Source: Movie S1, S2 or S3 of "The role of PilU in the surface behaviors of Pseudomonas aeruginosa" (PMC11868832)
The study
The authors use pilus labelling and single-cell tracking to compare type IV pili and surface behaviour in wild-type P. aeruginosa and in mutants lacking the pilus motor-related proteins PilU or PilT.

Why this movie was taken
It is one of three matching example recordings of bacteria on a surface, one per strain: wild type (S1), ∆pilU (S2) and ∆pilT (S3). The file carries no strain label, so the genotype here is not known. All three strains carry a plasmid for arabinose-induced PilA-S99C, a pilin variant used for pilus labelling. Cells were grown on glass in a flow chamber at 30°C under slow medium flow. The view is a single grey panel that appears to be bright-field; no fluorescent marker is visible, so pili are not shown. Frames are 30 s apart according to the supplement, so 440 frames cover about 220 min; no clock is printed. Scale bar 5 µm.

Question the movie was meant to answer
How do individual cells of this strain behave on the surface over time, and do they change position or orientation?

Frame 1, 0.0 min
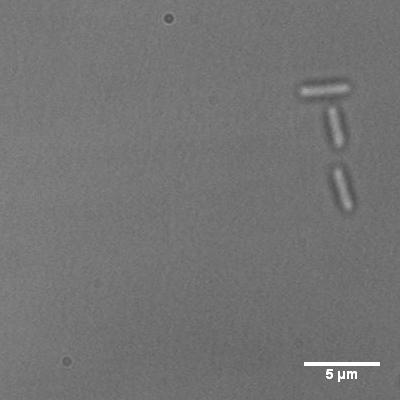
Three *Pseudomonas aeruginosa* rods have settled on the glass and lie flat along their length, the state from which surface movement and growth can begin. In this species type IV pili emerge mainly at the cell poles. From other work, the ATPase PilB drives PilA subunits into a growing fibre, the tip sticks to the surface, and PilT powers disassembly at the base, so the retracting fibre pulls the cell along (twitching) or tips it upright. PilU works only together with PilT (PMC6762196). Loss of PilT leaves cells with many pili that can hardly retract, while loss of PilU leaves near-normal, still retractable pili but colonies that fail to twitch (PMC12607626). The single polar flagellum can also spin or tilt an attached cell, so not every movement need come from pili.

The recording tests whether these cells stay put, crawl, reorient or leave as they grow under slow flow. Pili are unseen, so their action must be inferred from the motion of the bodies, and one frame cannot reveal the genotype.

The cells are about 2.7 to 3.4 µm long, with the longest probably furthest through its cycle, though none shows a clear constriction. The two shorter cells lie nearly in line, about 1 µm apart, and may be recently separated sisters. Most of the glass is still uncolonised.

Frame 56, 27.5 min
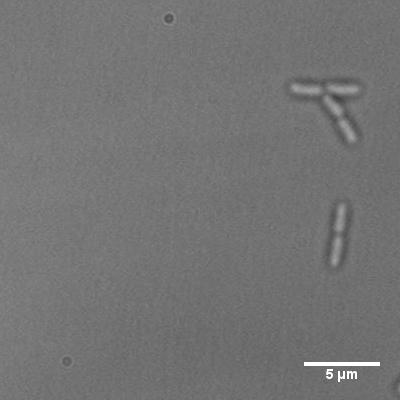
All three resident cells have elongated and built midcell septa, so the surface population is growing by division in place. Constrictions appear by about 14 min in the upper and middle cells, and by about 23 min in the lowest. Each pair still lies end to end, so whether the daughters have fully separated is unclear. The shortest cell constricted as early as the longest, so initial length was a poor guide to cycle stage.

The lowest cell also creeps about 3 µm away from the others, roughly 0.1 µm/min, and swings its axis back past its starting angle. Its neighbours barely translate, which argues against uniform flow drag; weak pilus pulling is plausible, but loose attachment or flagellar torque could do it.

Meanwhile what looks like one visitor passes through. A tilted cell at 9 min shifts toward the group at nearly 5 µm/min, touches the middle cell by 11, lies flat against it at 12.5, works around its outer end, then crawls off past the upper cell between 18.5 and 21 min at about 2 µm/min. The middle cell swings about 25° around its inner end between 12.5 and 16 min, while the visitor presses on it, so contact probably turned it. The visit lasted about ten minutes. Genotype remains open.

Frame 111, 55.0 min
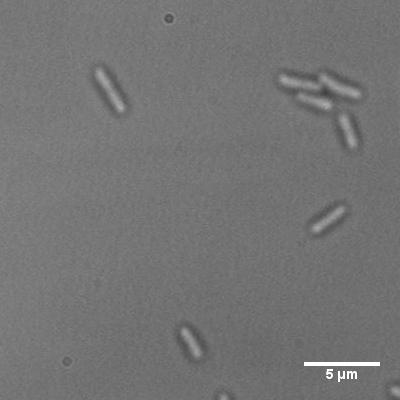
All three sister pairs have now separated, but their daughters behave differently: some stay and start a small cluster, while one leaves. By 32 min the lowest pair is split by a gap, and between 33 and 33.5 min one daughter quits that spot. An upright cell seen nearer the lower edge at 33.5 and 34 min may be that daughter; it lies down and is out of view by 35.5. Its sister keeps its old pole roughly in place while the newborn pole swings back and forth, as if held mainly at one end. In the upper four, daughters slide into overlap and the inner middle cell turns alongside its neighbour, probably through growth, pushing and local adhesion.

A different rod crosses the open glass. It enters from the left edge at about 29 min, before the sisters part, so it is a newcomer. It covers some 22 µm, at about 1.5 µm/min at first and 1 µm/min later, turns its course by more than 100°, then nearly stops by 50.5 min. Turning while neighbours stay put suggests twitching powered by pilus retraction, which would weaken the case for ∆pilT; flagellar motion or flow-assisted sliding remain possible. Another short cell has arrived by 55 min.

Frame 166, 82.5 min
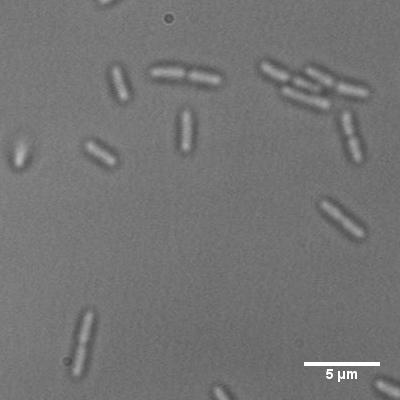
The population now shows two behaviours: anchored cells go through another division round, while others crawl, visit and leave. New midcell septa are plain in the cluster by 73.5 to 78 min, roughly 55 min after the first constrictions there, so growth stays brisk.

A visitor turns the lone anchored cell. A short cell stands upright at 56 min, approaches tilted at 57.5 and lies against the resident from 58.5 to 62.5 min. Over that contact the resident swings by about 145°, then relaxes by about 30° as the visitor leaves at over 3 µm/min. It had held its heading before the touch and holds it again after 64 min, while it elongates and begins to constrict. So the swing was probably driven by contact, through pushing or pilus attachment between the two.

The rod that had crossed the open glass divides where it stopped: its daughters hinge apart by 73.5 min, and by 78 one has moved away and turned while its sister stays.

A still-joined pair reaches the cluster at about 72 min, slides along its edge by 78 and is on open glass about 9 µm away by 82.5, roughly 1 µm/min. Cells moving in different directions beside stationary neighbours fit twitching by pilus retraction, further weakening ∆pilT; wild type and ∆pilU remain indistinguishable.

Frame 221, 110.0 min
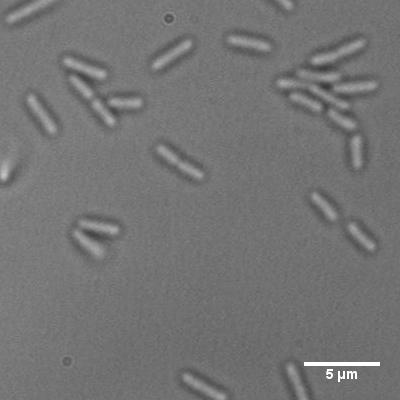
The population is colonising by two routes at once, growth inside the cluster and continued exchange with mobile cells, and these roles now overlap. A still-joined pair enters from the lower edge at about 97 min and crawls some 16 µm to the left-hand cells by 107 min, at about 1.9 µm/min. A rod that lingers in the centre from about 98 min is constricted by 110. So constricting cells can travel, softening the earlier split between dividing, anchored cells and crawlers.

The lone anchored cell has divided again, but this time both daughters stay in line, about 1 µm apart, while a visitor touches them only briefly near 105.5 min. In the cluster, the pair below it hinges at its division site by about 97 min. A short cell at the cluster's outer end slides free at about 100 min and crawls 7 µm across open glass by 108, about 1 µm/min, until it lies beside the joined pair on the left. The cluster therefore gives up members as well as adding them.

The joined pair and the departing cell move on different headings beside still neighbours, which favours pilus retraction over passive drift and makes ∆pilT still less likely, though detachment and reattachment could contribute. Wild type and ∆pilU remain unresolved.

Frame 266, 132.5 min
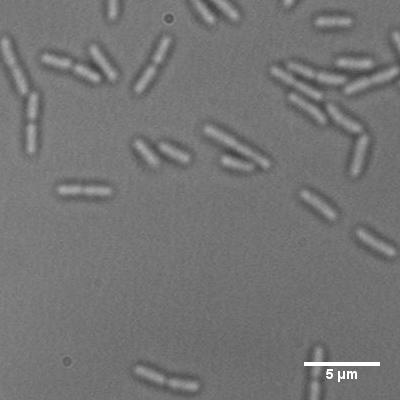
Division and traffic now work together: cells that have settled divide, and mobile cells keep dropping in beside them. The central pair hinges, straightens by 121 min and separates by 125, with its daughters' centres a little over 2 µm apart. One stays, while the other creeps away by about 1.6 µm more by 132.5 min. Each then has a neighbour that is an arrival rather than progeny. The short one crawls in from the group above between 128 and 129.5 min. The long one is probably a still-joined pair that hops several µm between 30 s frames from 129 min and is tilted off the glass at 131.5; hops that fast suggest loose attachment, flagellar motion or flow more than steady twitching.

On the left, four or five cells gather briefly at 114 min, but only two are nearby at 117.5. One that remains turns by roughly 50° between 121 and 132.5 min while building a septum, so division does not prevent reorientation. Pilus pulling or flagellar torque could turn it.

The separated pair below the cluster stays in place, each cell lengthening about 22% in 20 min, implying a doubling time near 70 min. Its stability beside rapid turnover suggests cell-to-cell differences in motor activity or adhesion, rather than flow. This still disfavours ∆pilT but cannot separate wild type from ∆pilU.

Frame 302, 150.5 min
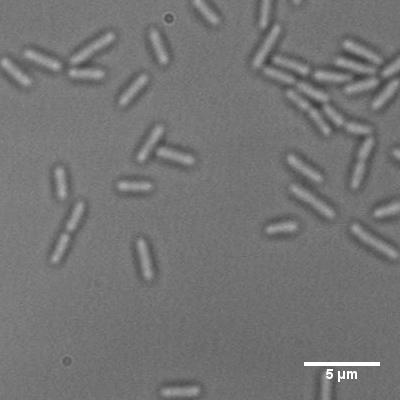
The population is in another division round, but moving does not wait for separation. The left-hand pair hinges at its septum by 141.5 min and splits at about 142.5. One daughter then swings toward a right angle with its original axis while the other keeps its heading and slides away, leaving their centres about 5 µm apart. Loss of the shared wall probably lets each daughter's pili or flagellum act independently.

Yet a still-joined pair comes in from the upper edge, passes the cluster by 139 min and crosses through the central cells to the left-hand group, latterly at about 2 µm/min. A single rod from the left edge goes the other way, covering some 17 µm to the cluster's upper edge by 144.5 min at about 1.8 µm/min, and the two pass each other near 141.5. Another rod advances lengthwise from the lower edge at about 1 µm/min. Opposed headings favour pilus retraction over flow, further disfavouring ∆pilT; wild type and ∆pilU remain unresolved.

In the central group, one cell swings repeatedly around its end beside its quieter neighbour, suggesting polar anchorage. The daughter that had left the central pair creeps on about 4 µm (roughly 0.25 µm/min) to the separated anchored pair, elongating as it goes. Within the cluster, several cells constrict or divide but stay packed, so division alone does not trigger dispersal.

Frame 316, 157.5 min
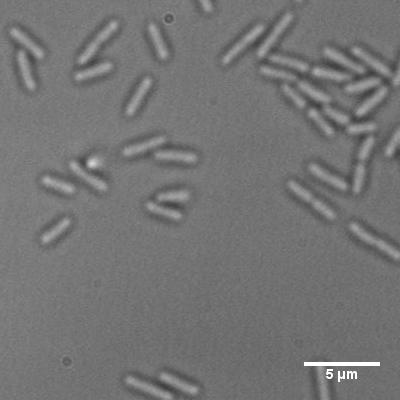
The population has become more mobile: one cell rises off the glass while several neighbours crawl past. A rod lying near the central pair begins to tip at about 153.5 to 154 min, just as a crawling rod's pole reaches it, and is nearly upright by 156.5, seen as a compact bright spot. The upright cell then shifts about 3.5 µm by 157.5 while it stays beside that same crawler, so contact may have both tipped and carried it. Pole-anchored pilus retraction or flagellar torque could also lift it; standing often precedes detachment in this species, but it has not left yet.

Two short cells follow nearly the same route from the right into the central group, each at roughly 2.7 µm/min. Shared flow or deposited polysaccharide could guide them, but the crawler beside the upright cell covers about 5 µm on a different heading at 1 µm/min. The lower-left joined pair separates at 152.5 min, and one daughter leaves the field at about 2.5 µm/min while its sister only turns. This fits working pilus retraction and disfavours ∆pilT; wild type and ∆pilU remain open.

Meanwhile two elongated cells below the cluster have built midcell septa, so growth continues alongside the traffic.

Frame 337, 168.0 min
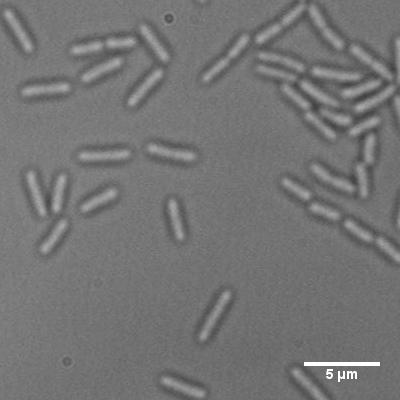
The population is spreading as well as growing: daughters pull apart and some cells abandon their neighbours. The upright cell does not detach: it lies back down between 159.5 and 160.5 min, then crawls to the upper-left cells at about 1.5 µm/min and leaves the field near 166. Standing was therefore a brief posture between spells of crawling. The rod that had travelled beside it goes on alone and exits on the left.

Two left-hand cells each swing about 100° in opposite senses with much smaller displacement, which uniform flow cannot easily explain; off-centre pilus pulls or flagellar torque about an adhesive anchor could. At the lower edge, one rod leaves its partner after 164.5 min at about 2 µm/min and turns upward. A faster rod crosses the whole field in a nearly straight line from 160.5 to 166 min, averaging almost 5 µm/min and reaching about 8 in one step where it is tilted, so flow-assisted sliding is likelier there than twitching.

The paired cells below the cluster become four aligned daughters. A cell from the cluster's upper edge slides out about 2 µm, then constricts, so cluster membership is loose. ∆pilT remains unlikely; wild type and ∆pilU unresolved.

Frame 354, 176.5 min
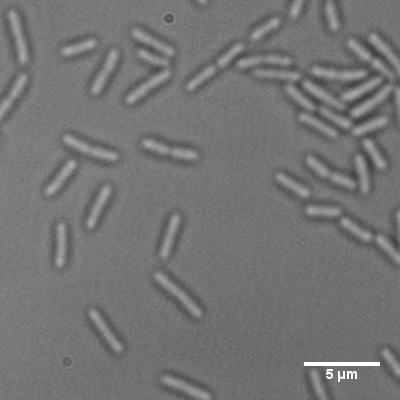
The population is exchanging members while those that stay keep dividing. From the left-hand group, one rod probably crawls away lengthwise, about 12 µm by 175 min (near 2 µm/min), and is out of view by 176.5 min. A second rod enters from the lower edge at 172 min and passes it the opposite way at roughly 1 µm/min. Such opposed runs fit each cell being hauled by its own retracting pili rather than by flow, so ∆pilT stays unlikely.

Other cells mostly turn. One in the group swings about 150° in one sense while its centre shifts only about 1 µm; another, above it, swings the other way while moving off to the left. Successive pilus pulls or slow flagellar torque around an adhesive contact could do this.

Upper-left sisters separate by 169.5 min, and one tucks in alongside a neighbour while the other barely shifts. Septa deepen in one of the central pair and in a rod below the cluster. Wild type and ∆pilU remain indistinguishable.

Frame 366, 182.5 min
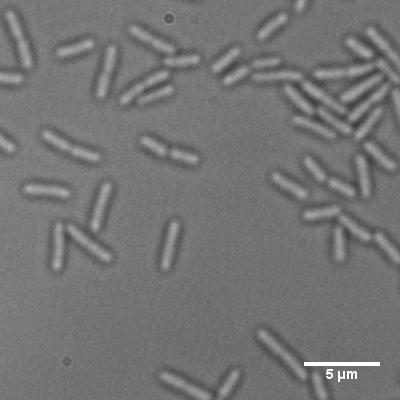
Several cells now crawl at once on opposed headings, much as pilus retraction would produce. A long rod, about 4 µm and probably near division, travels roughly 8 µm away from the left-hand group at about 1.3 µm/min. A shorter rod crosses some 6 µm the other way and stops beside an anchored rod in that group. Another covers about 9 µm from the lower edge to the aligned cells below the cluster. Flow alone would not send cells both ways, so ∆pilT remains unlikely; wild type and ∆pilU remain unresolved.

One left-hand rod swings about 120° in one sense while its centre shifts only about 1 µm, again suggesting off-centre pilus pulls or flagellar torque about an adhesive contact.

Division also feeds the rearrangement. By 180.5 min a constricted cell near the cluster splits, and one daughter turns off-axis. The pair below the cluster separates yet stays in place, while a neighbouring left-hand pair deepens its septum and bends there.

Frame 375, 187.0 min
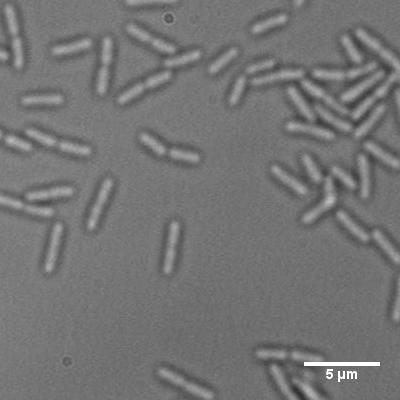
The residents enter another division round while neighbours crawl past them, and moving cells also rearrange the cells they touch. A short rod pressed against an upper-central dividing cell slides out almost lengthwise and travels about 7.5 µm at roughly 1.7 µm/min, while that cell stays and its septum deepens. At the lower edge, what looked like a short rod proves to be one end of a joined pair, which glides in and swings across as a longer rod withdraws. Joined daughters can therefore still move, probably pulled by retracting pili.

Below the cluster, another short rod threads between two cells, advancing about 3 µm while its neighbour swings some 30°. Its bright inner end suggests it is tilted. Pilus traction probably drives this, with contact pushing the neighbour aside, though flagellar torque could contribute.

The lone rod below the central pair shows a faint midcell constriction. It is one of the two short cells that crawled in along the same route at about 153 to 157 min, and it has since drifted only about 2 µm, so a fast crawler can settle and grow to division. Several cluster cells deepen their septa without dispersing. These varied headings still disfavour ∆pilT, but wild type and ∆pilU remain unresolved.

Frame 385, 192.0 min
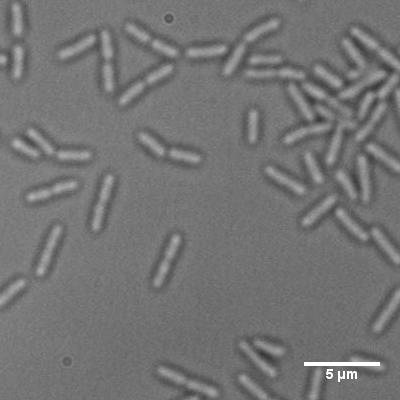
The population keeps coupling division to dispersal, and crawling cells now disturb the cluster they meet. The short threading rod advances at about 0.8 µm/min, then slows to roughly 0.3 µm/min as its leading end reaches the cluster's lowest cell, which swings about 25° meanwhile; pilus traction plus contact pushing probably explains both. Its bright end fades once it clears its neighbour, so overlap is likelier than the tilt I suggested.

Separation frees some daughters. The joined pair at the lower edge splits by 188.5 min, and one daughter travels about 4 µm at 0.8 µm/min while its sister stays. In the upper cluster, a freed daughter turns some 40°, but upper-left sisters part by only a narrow gap.

Another short rod leaves the cluster's flank steadily at 0.5 µm/min, while two cells exit on the left, one near 3 µm/min. Flow may assist that exit. Septa deepen in two left-hand rods. Working retraction remains likely; wild type and ∆pilU are unresolved.

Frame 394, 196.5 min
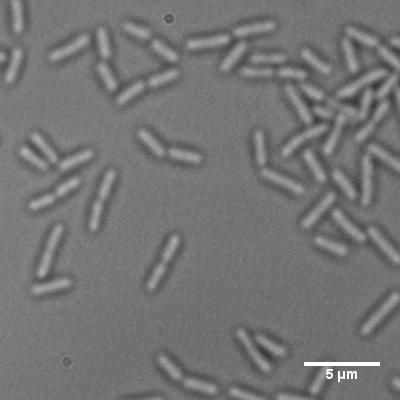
The division round is now resolving into daughters that hinge or part, while arriving crawlers make pole contacts with residents. The lone rod below the central pair, faintly constricted at 187 min, is deeply divided by 196.5, and two left-hand rods likewise show clear septal gaps. One upper-left pair bends at its septum and another opens a wider gap, yet most daughters stay close, so separation permits rather than compels departure.

A rod from the left edge touches the lower pole of a long rod at about 193 min. The long rod, lying flat throughout, swings by about 16° within a minute and turns back by 196.5, perhaps from contact pushing or its own pilus pulls. The short rod leaving the cluster's flank creeps on at about 0.35 µm/min until it reaches another rod's pole.

On the cluster's edge, one rod turns about 30° and reverses within a minute, more than once, while shifting about 1 µm, consistent with pilus release or flagellar torque. A newcomer enters from the right at about 1.5 µm/min, slowing as it nears the cells. Retraction remains likely; wild type and ∆pilU are unresolved.

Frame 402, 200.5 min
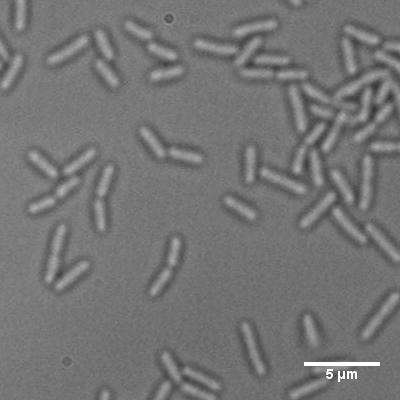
The surface population is now losing attached cells while those that remain keep separating. One upper-left daughter swings under a neighbour and tilts at 199.5 min, then is gone by 200. One of two parallel rods in the left-hand group is present at 199 but gone by 199.5. Neither is seen crawling away, so detachment into the flow is the likeliest cause. Above the cluster, a rod rises, lies down again by 199 min, then leaves that spot. It may be the cell at the upper edge, so release is not certain.

Traction still moves others: the short newcomer that entered from the right does not join the cluster but crosses its lower flank almost lengthwise, covering about 6.5 µm at 1.6 µm/min, as pilus retraction would produce. At the lower edge, another quits its long neighbour and turns, apparently partly tilted.

The curved cluster cell bends at its septum, then splits into two angled daughters. The lone pair below the central cells and a left-hand pair hinge too, as expected when the shared wall loosens. Working retraction remains likely; wild type and ∆pilU are unresolved.

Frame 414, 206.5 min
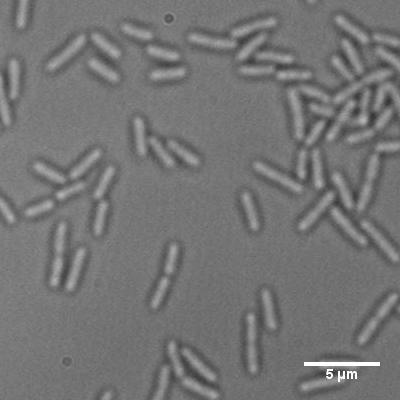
The population is still taking in crawlers, and arriving cells now wedge among residents. A short rod left on open glass covers about 5 µm at roughly 1.5 µm/min, reaches the central pair by 203.5 min, then slides more slowly between its two cells. The left-hand resident swings toward a right angle with the newcomer's path, probably from contact pushing plus its own pulls. Another rod enters from the upper edge at about 1.1 µm/min and stops alongside a cluster cell, while one beside the cluster's lower flank backs away at about 0.5 µm/min. These opposed headings again fit retracting pili rather than flow.

At the lower edge, a rod jumps about 2.5 µm in a minute, then pivots until nearly parallel with its long, constricted neighbour, as pulling followed by re-anchoring could produce.

Division continues: septa become plain in two long right-hand rods, and the lone pair below the central cells straightens with a clearer gap yet stays. Working retraction remains likely; wild type and ∆pilU are unresolved.

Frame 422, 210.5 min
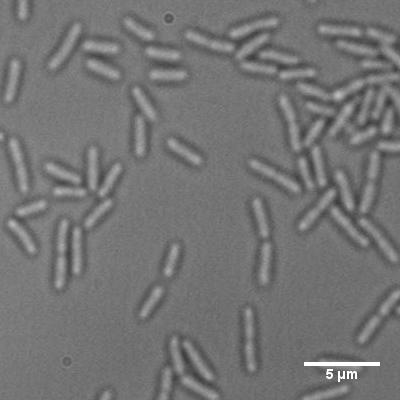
The population is still in traffic, and cells pass through groups as well as joining them. The rod that wedged into the central pair slides on for about 3.4 µm, mostly after 208.5 min at roughly 1.5 µm/min, and emerges beyond the left-hand resident, so it was passing through rather than settling. At the lower edge, a rod slips along its constricted neighbour, jumps about 2 µm in a minute and stops at the pole of the rod that had backed off the cluster's flank. A long rod at the left edge meanwhile travels the opposite way to the central crawler at about 1 µm/min, again fitting pilus retraction over flow.

In the left-hand group, one cell swings about 50° around its inner pole, probably held there by adhesion. Several cells at the cluster's upper edge realign abruptly between 209 and 210 min, perhaps through linked pulling and pushing.

The lone pair below the central cells parts suddenly after 210 min, the lower daughter shifting nearly 1 µm, as if residual septal attachment had given way. Wild type and ∆pilU remain unresolved.

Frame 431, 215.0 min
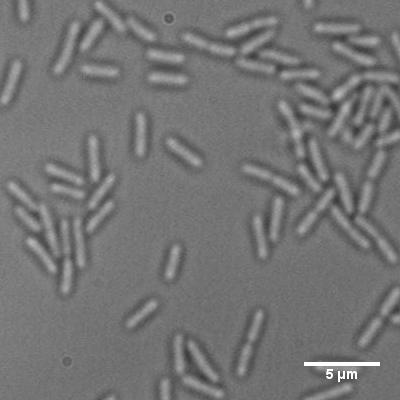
The lone pair below the central cells does not slide past itself after parting: the lower daughter shifts about 1 µm and turns by 212.5 min, then rests, with its sister still in place and their centres about 4 µm apart. Breaking the septal link therefore lets a daughter move a little but does not at once set both crawling.

The clearest counter-movement is between two rods that met pole to pole near the cluster's lower flank. The crawler from the lower edge overlaps the flank rod from 211.5 min and climbs about 3 µm alongside it by 215, while the flank rod slides roughly 1 µm the other way. Uniform flow cannot drive neighbours in opposite directions; independent pilus pulling or mutual pushing could.

Crawlers also reorient residents. On the left, the long rod advances about 4.7 µm at 1 µm/min and wedges beside the constricted pair. A short resident starts turning around the time of contact, swinging some 65°, and another rod follows the same route from the edge. The crawler from the central pair covers about 6 µm at 1.4 µm/min between the upper-left cells, and one neighbour turns about 60° as it passes, probably pushed.

At the cluster's flank, a cell appears tilted across a long rod. Constrictions deepen in three long rods. Wild type and ∆pilU remain unresolved.

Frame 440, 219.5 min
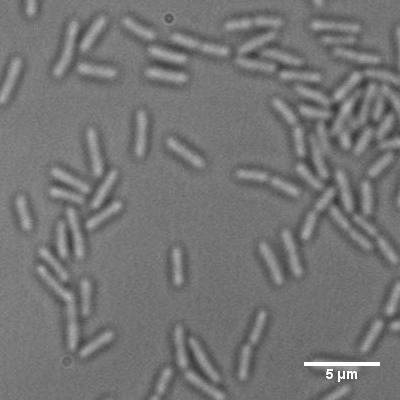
Several long rods now finish separating while crawlers thread the left-hand group, so the recording closes with growth and motility running together. The long rod that had wedged beside the constricted pair slides through and out, about 6.4 µm at 1.4 µm/min. A shorter rod follows its track and stops in the space it left, while a third starting alongside that follower stays behind.

The lower daughter of the lone pair, at rest since parting, starts to crawl at about 215.5 min and approaches lengthwise from the other side at about 0.8 µm/min, ending near the leader's front pole, while its sister only turns in place. So a cell that had been still for most of an hour before dividing can leave a daughter with working motility. Opposed headings again favour pilus retraction; a shared track could reflect deposited polysaccharide or simply the gap between neighbours.

Below the cluster, one of two parallel rods advances toward a dividing pair, then backs away over 3 µm along its axis, as if traction had switched poles. The upper-left crawler leaves near the upper edge by about 216 min, probably out of view.

Four or five constricted rods now show clear gaps or hinges, mostly in place. Sustained crawling makes ∆pilT unlikely, but without visible pili or a matched comparison, wild type and ∆pilU remain unresolved.

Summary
*P. aeruginosa* colonises the glass by growing in place while some cells crawl, arrive and leave. In this species, retracting polar type IV pili can haul cells along; here pili are unseen, so that cause is inferred. Three flat rods at 0 min constrict by about 14 to 23 min and their daughters separate by 55 min. The next septa appear at 73.5 to 78 min, about 55 min later. From about 30 min, rods cross the glass, mostly at 1 to 3 µm/min, while neighbours stay put. By 132.5 min roughly 30 cells form a cluster on the right and small scattered groups, and traffic increases after 150 min. Opposed runs recur at 141, 150, 176, 182 and 219 min. Other cells pivot about one pole, and a few stand up and lie down again or vanish (153 to 160, 199 to 200 min). By 219.5 min nearly 80 cells are in view, more than doubling every 55 to 60 min from three cells would give (about 40 to 50), so arrivals probably exceed departures. Crowding increases, yet crawlers still thread between residents.

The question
Cells of this strain do change both position and orientation, though unevenly. Some residents barely shift for an hour or more, others swing 50 to 150° about an anchored point, and some crawl several µm. The movie answers this clearly for behaviour. The best evidence is the newcomer's 22 µm path at 29 to 50 min, the joined pair crawling 16 µm at 97 to 107 min, and the opposed runs at 141, 176 and 182 min. It answers only partly for mechanism: pilus retraction fits best, but flagellar torque, pushing and flow may contribute, especially for tilted cells moving above 4 µm/min, and 30 s gaps blur some identities. Sustained crawling makes ∆pilT unlikely. A matching unlabelled recording of another of the three strains is far stiller: cells there vacate about 8 to 10% of their area per minute, against about 20 to 34% here. Loss of either motor should reduce crawling, and ∆pilU colonies fail to twitch (PMC12607626), so wild type is the better guess, but ∆pilU cannot be excluded without the third recording and strain labels.

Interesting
1. Touch often precedes reorientation. A resident swings about 145° while a visitor lies against it (58.5 to 62.5 min), another turns about 25° under a visitor (12.5 to 16 min), and a rod tips upright as a crawler's pole reaches it (153 to 156.5 min). Other wide swings (168, 176 min) have no obvious partner, so polar anchoring with off-centre pilus pulls or flagellar torque is also possible. Sure of the timing, unsure of the driver. Test: pilus labelling at seconds resolution, in flagellum-less and pilin-less strains.

2. Sisters often part ways: one leaves while the other stays (33, 153, 188 and 215.5 min). Sisters may inherit different polar machinery or c-di-GMP levels. Separation itself is not required for movement, since still-joined pairs travel (97 to 107, 139 to 150 min). Moderately sure of the pattern. Test: lineage tracking with labelled pili and a c-di-GMP reporter.

3. Crawlers sometimes follow the same route (150 to 157 and 215 to 219 min). Deposited Psl could guide them, but gaps between neighbours or chance might suffice; low confidence. Test: stain Psl, compare a Psl mutant, and measure track reuse against randomised paths.

